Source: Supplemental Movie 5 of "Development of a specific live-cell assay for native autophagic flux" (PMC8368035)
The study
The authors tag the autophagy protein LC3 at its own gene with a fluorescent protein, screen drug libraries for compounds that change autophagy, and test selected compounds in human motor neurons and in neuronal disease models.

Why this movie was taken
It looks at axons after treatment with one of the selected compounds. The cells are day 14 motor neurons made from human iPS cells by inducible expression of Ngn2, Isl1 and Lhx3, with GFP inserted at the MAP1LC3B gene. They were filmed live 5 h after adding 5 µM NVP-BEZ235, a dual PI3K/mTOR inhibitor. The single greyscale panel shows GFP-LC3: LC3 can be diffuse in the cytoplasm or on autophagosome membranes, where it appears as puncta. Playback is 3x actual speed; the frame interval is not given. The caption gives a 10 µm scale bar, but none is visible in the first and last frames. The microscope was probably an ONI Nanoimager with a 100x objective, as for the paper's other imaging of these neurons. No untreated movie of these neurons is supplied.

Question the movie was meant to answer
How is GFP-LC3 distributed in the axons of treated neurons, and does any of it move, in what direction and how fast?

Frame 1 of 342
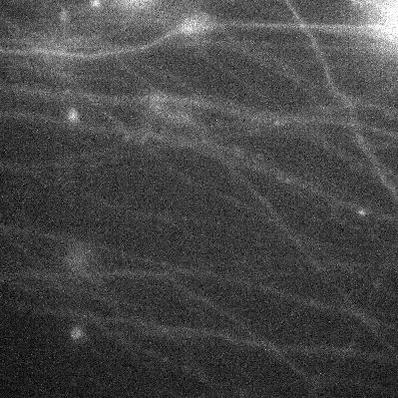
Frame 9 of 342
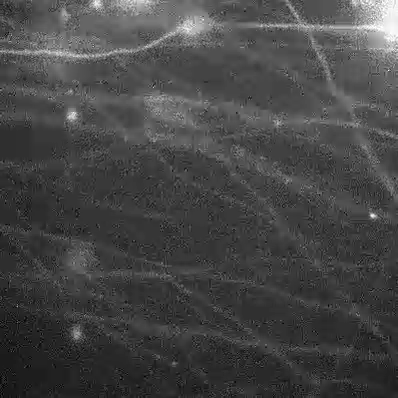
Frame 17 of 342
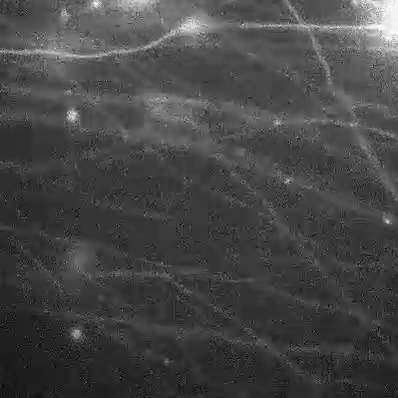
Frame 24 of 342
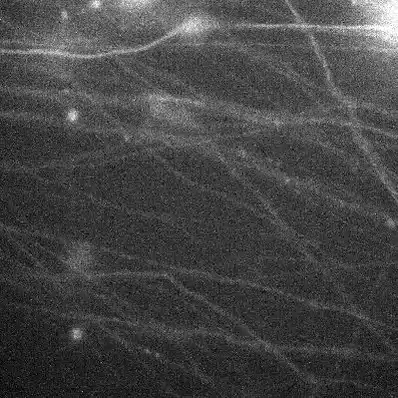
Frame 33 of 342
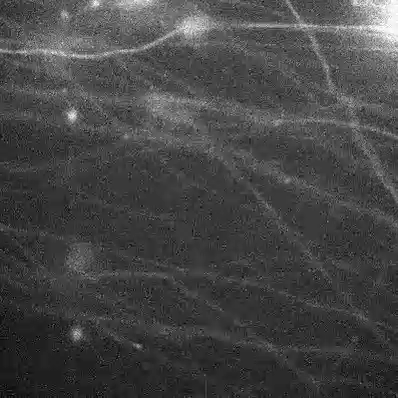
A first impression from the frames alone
LC3 structures repeatedly rest where processes cross. Four resting places coincide in projection with a crossing or contact: the initial rest on the upper crossing axon, the punctum below the hazy patch, the punctum that settles at the axon crossings from about frame 150, and the fast vesicle stopped under the thick neurite from about frame 228. The punctum farther along is a clear exception, being held away from an obvious crossing. Crossings could be contacts, branch points or bends where microtubule ends, actin or synapse-like machinery capture autophagosomes. In a dense mesh, coincidence is a serious alternative.

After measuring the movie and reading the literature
LC3 spots sometimes rest near fibre crossings
In one movie of drug-treated human motor neurons, six of ten resting autophagy-marked spots lay within a few pixels of a place where fibres cross or meet in the image, but a comparison along each spot's own fibre does not clearly separate this from chance, and a second movie shows only one of twelve.

Missing tests first. Whether the processes touch, whether synapses or microtubule ends lie there, and whether the drug matters cannot be tested: one channel, one plane, no untreated neuron movie. The one repeat possible, Movie 4 with another drug, came out against the claim: 0 or 1 of 12 long-lived puncta lies near a traced contact.

Autophagosomes in axons move in runs broken by pauses. The question is whether LC3 vesicles in this field choose crossings to pause. The rests are real. With no measurable drift, one punctum stays below the haze throughout, one sits on the upper axon until about frames 60-80, one wanders and holds within about 5 px from frame 111 to 312 before drifting back, and a fast vesicle parks under the thick neurite. In the last two, 2 of 2, arrival and arrest are both seen. The punctum below the haze is weaker, because its brightness is near the sum of the overlapping axons. The reader's 'clear exception' also lies at an apparent divergence, which shows how readily this mesh supplies a junction.

I compared each rest with shifted positions along its own axon. Six of ten lie within 5 px of a contact, against 2.5-3.8 expected: p 0.013 with a narrow contact definition, 0.118 with a wider one. Without the overlap-like spot it is 5 of 9, p 0.034 or 0.201. Rests not on the reader's list give 1 of 5, no excess. The named four give 4 of 4 but were chosen with crossings in view. Whole-network comparison gave p 0.007-0.089, automatic maps p 0.025, 0.33 and 0.11, and my first trace 2 of 4. My traces were not blind.

So the stated rests are confirmed as positions, and a preference for crossings is a hint limited to this field. Ordinary pausing in a crowded projection is the best reading. Capture at contacts, boutons, branches or microtubule ends stays possible but untested.

The nearest work I opened shows LC3 complexes stopping at labelled boutons; shared pause sites and pauses at microtubule ends are also known. Only the axon-crossing idea would be new. The source paper's searched text, Figures 6, 7 and S7, and the supplement describe moving and abundant puncta or per-cell counts, not where axonal puncta rest.

A useful test is blind tracing in three dimensions with automatic stop detection over many fields, with and without drug.

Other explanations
1. Capture at physical contacts or nascent boutons (about 12%). For: 2 of 2 seen arrivals; LC3/SIPA1L2 complexes stop preferentially at boutons (PMC6884526). Against: no membrane or synapse label; the settling vesicle leaves again; Movie 4 0-1 of 12.
2. Microtubule ends, bends or branch points (about 13%). For: the fast vesicle stops where its thin process meets the thick neurite; (286,179) is at an apparent divergence; precursors pause at microtubule ends (PMC7873188). Against: no cytoskeletal label; branch and overlap look alike here.
3. Added brightness where axons overlap, as main cause (about 7%). For: at (125,137) peak 112 is near what its neighbouring axons sum to, and its contrast, 21, equals the plain crossing at (313,46). Against: other plain crossings reach only 7-14, and the settling, fast and fading spots change with time.

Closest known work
Nearest, PMC6884526 (opened): LC3b/SIPA1L2 complexes preferentially stop at synaptotagmin-labelled boutons in rat hippocampal axons. Same: LC3 structures stopping at particular axonal sites. Left as new here: only the unproven idea that projected axon crossings are such sites in human motor neurons.
PMC3103415 (opened): synaptic vesicle and active-zone transport vesicles share repeated pause sites and respond to contact; other cargo.
PMC6669925 (opened): dendritic lysosomes stall at actin patches, tested against shifted masks; other compartment.
PMC7873188 (opened): precursors pause at microtubule ends in C. elegans.
PMC8916118 (opened): axon branches concentrate organelles by cryo-tomography; static.
PMC10304398 (opened): paused and stationary LC3 vesicles in iPSC neurons; crossings not mentioned in the passages read.
PMC3862581 (title and opening only): neurite intersections as synapse targets.
Nine searches found no report on LC3 rests at axon-axon crossings.

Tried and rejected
General blob tracking was swamped by axon texture. Skeleton junction maps overcounted crossings in noise and haze. Oriented-filter maps marked up to 72% of ridge pixels as crossings. My first hand trace missed contacts because axon ends stopped short; it was corrected after seeing stop positions, so traces are not blind. The upper spot's tracker was lost after it faded. Movie 4 detection mixed soma and neurite texture with puncta; my first Movie 4 trace missed a junction near (192,178) at tolerance 6 px, so the repeat with wider tolerances is used. A drug comparison, a depth test and a contact test cannot be run: no untreated neuron movie, one plane, one channel.

